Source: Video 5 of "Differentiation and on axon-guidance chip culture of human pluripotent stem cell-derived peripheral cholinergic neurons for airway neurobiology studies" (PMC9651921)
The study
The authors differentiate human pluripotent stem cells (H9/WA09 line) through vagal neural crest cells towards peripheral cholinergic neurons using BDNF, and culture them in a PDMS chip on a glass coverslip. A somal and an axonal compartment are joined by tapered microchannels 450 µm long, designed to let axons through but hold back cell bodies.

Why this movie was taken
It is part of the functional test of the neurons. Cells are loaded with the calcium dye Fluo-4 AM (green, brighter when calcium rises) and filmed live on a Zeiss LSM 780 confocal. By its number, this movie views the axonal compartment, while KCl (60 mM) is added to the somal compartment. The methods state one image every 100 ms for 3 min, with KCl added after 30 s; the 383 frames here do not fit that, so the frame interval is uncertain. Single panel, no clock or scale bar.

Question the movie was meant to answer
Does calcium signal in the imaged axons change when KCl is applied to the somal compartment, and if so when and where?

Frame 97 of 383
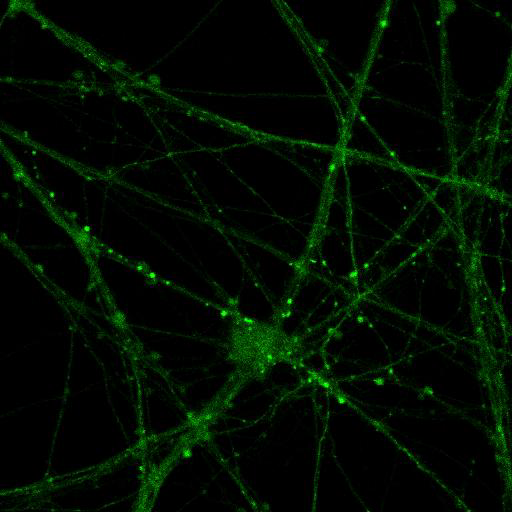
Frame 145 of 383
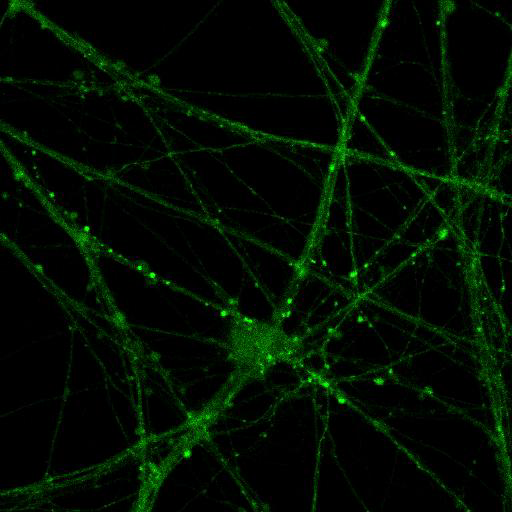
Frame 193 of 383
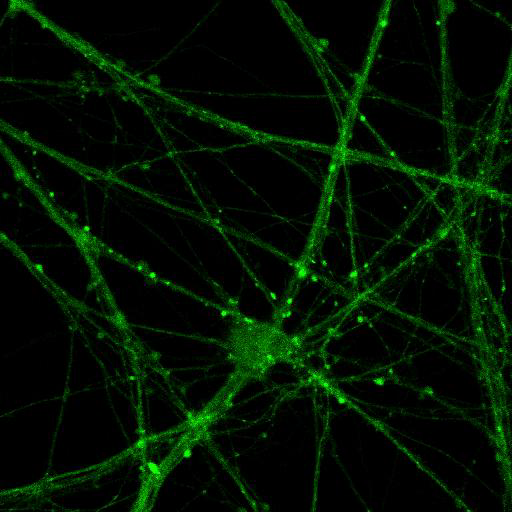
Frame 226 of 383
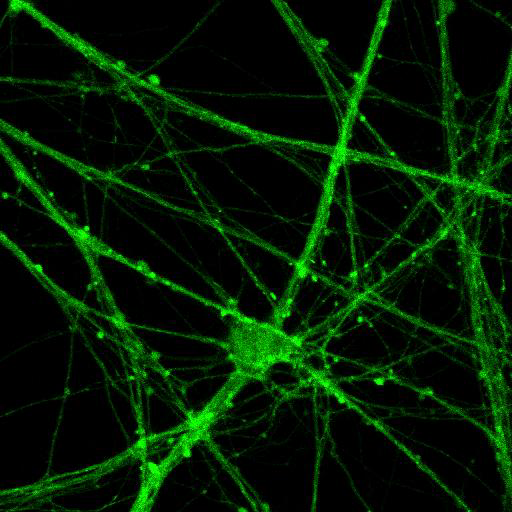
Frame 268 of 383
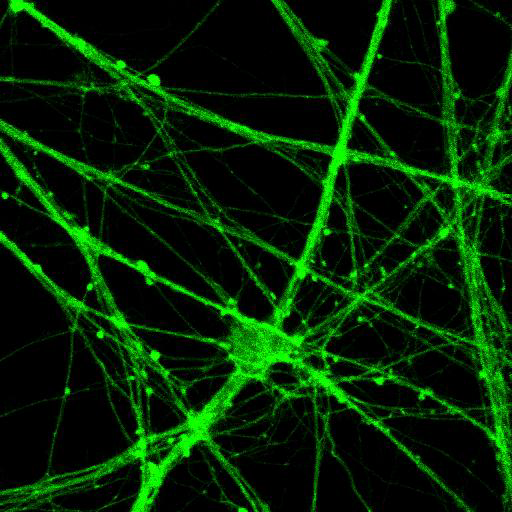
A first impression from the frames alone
Swellings switch to high Fluo-4 one by one, starting before the network response, and mostly stay high. Seen: individual swellings brighten steeply at different times, one by about frame 97, others around 132-164, two above the mass around 168-187, and another on the left strands around 230-252. Most then stay bright while their shafts rise slowly; the one near the right-hand bundles drops partly before rising again. Known: varicosities carry calcium channels and stores, and stressed axons can lose local calcium control. Inference: each swelling may have its own threshold and behave almost like a switch. The early ones suggest that local calcium control was already failing, or very close to threshold, before the shared trigger. This could reflect release-site physiology or early axonal stress rather than graded axon depolarisation.

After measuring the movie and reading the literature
A few axon swellings brighten before their axons
In one film of lab-grown human nerve fibres, about one swelling in seven brightened with calcium dye well ahead of nearby fibre, but most rose with the fibres, and the clearest early jumps mostly coincided with a small first step seen across the field rather than coming before it.

What cannot be tested comes first: this movie has no vehicle control, volume dye, blocker or repeat, so the cause of any swelling's brightening is open.

What is seen is a minority effect. Against its three nearest shaft sites, 32 of 229 detected blobs lead by at least 20 frames, compared with 11 of 268 shaft sites; 10 against 1 lead by at least 40. The median blob leads by 1 frame and 12 lag, so most swellings rise with their axons. Single cases are clear: C goes from 65 to 174 between f131 and f150, G from 29 to 152 over f160-190, H from 25 to 160 over f170-190, beside axon that changes much less. The field does not move over the first step and almost nothing dims, which argues against whole-field focus change. Later plateaus of several are saturated.

The first reader's order of events does not hold for the main group. A small step begins at f132-135, well before the large rise from about f175. It lifts 95% of shaft sites, with half-times f134-147 in the 75 large enough to time. Unselected sharp jumps before f190 occur in 8 of 232 blobs: five at f134-144, three at f171-185, none earlier. Of nine swellings selected for this step, five lose at least a fifth of their rise before rising again. That is recovery rather than a latched switch.

Some things go against a purely shared trigger. A brightens from about f73 or before, though gradually, and its steepest stretch overlaps a 2% field-wide blip. A few others creep up before the step, one bead dims, and G and H fire between phases. Local calcium control therefore remains possible for these few.

My reading, inferred, is a shared two-phase stimulus amplified in some swellings. Conducted spikes or a pressure pulse could make the first phase. The second could involve potassium reaching the axonal side, since the supplement states that media stay separate only at hydrostatic equilibrium. If frames are one second apart, the step starts some 10 s before the arrow in Fig. 4N, so even KCl as its cause is not shown.

The paper plots the step in Fig. 4N without comment, and does not mention swellings in the passages read; Fig. 6, cited for calcium imaging, shows only staining. The nearest work found that calcium differs between swellings of flow-injured human axons on a chip, 54% raised throughout and 28% not at all (PMC9494812). Only the setting and timing are left as new, from one movie, with neither of two other independent movies able to test it.

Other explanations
1. Each swelling has its own threshold or failing calcium control (first reader): about 20% as the main cause. For: 32/229 leaders; G and H rise 5-6 fold (H 26 to 148, f165-185, while one side of shaft goes 40 to 47 and the other, already bright, 137 to 184). Against: median lead 1 frame; no unselected jump before f134; recovery in most of the step group.
2. Mechanical pulse from pipetting: about 30% as trigger of the first step, overlapping with the best explanation. For: timing close to addition, known mechanosensitivity of varicosities. Against: no field movement. Untested (no vehicle control).
3. Dye volume and black-level clipping inflating ratios in swellings: likely contributes to size; cannot by itself make timing differ. Untested (no volume dye).
4. Focus or swelling motion: about 5% for the main cases, from no shift and almost no dimming. Small local z movement of a single swelling is not excluded.
5. Spontaneous activity, phototoxicity or early degeneration for the pre-step rises (A, (362,118), (263,435)): undecided, about even. Baseline mean creeps 12.0 to 13.1 by f129, and a 2% field-wide blip occurs at f75-77.

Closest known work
Nearest, PMC9494812 (opened, passages): human stem-cell neurons on a chip, Fluo-4 plus membrane mCherry, flow injury; 54% of swellings have raised calcium throughout, 18% for part, 28% none, only 15% preceded by raised calcium. Same: calcium differs between swellings of human axons on a chip. Differs: direct flow injury and newly formed swellings; here existing swellings and KCl given to the somal side.
PMC7508847 (opened, passages): Fluo-4 in cut mouse sympathetic axons; calcium concentrates in spheroids over 90 min. Differs in injury and time scale.
PMC3835735 (opened, passages): KCl on sensory axons gives a calcium response read at the soma, blocked by lidocaine; the opposite direction to this movie, and no swellings. It shows conduction across a chip is possible, not that it occurs here.
PMC7886671 (opened, passages): rapid mechanically induced varicosities and back-propagating spikes. PMC8785443 (opened): no useful calcium passage found.
PMC12502544 (abstract only): dendritic beads keep high calcium.
Left as new: only the setting and timing, in one movie. My searches found no report of it, which is weak evidence.

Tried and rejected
Field drift, whole-field focus change, repeated frames: not found. A slow-phase front across the field: plane fit R2 0.04. Faster rise of swellings in general: not different (p=0.09). Swelling detector in Videos 3 and 4: positives gather at KCl but lie mostly on cell bodies and shifting structures, with many negatives (34 up, 20 down; 45 up, 32 down; main 104 up, 12 down), so not a valid repeat. Video 1 as a control: identical to Video 3. In my first draft, nine step-group swellings were used as if an unselected sample, and the lidocaine result was read in the wrong direction; both corrected.

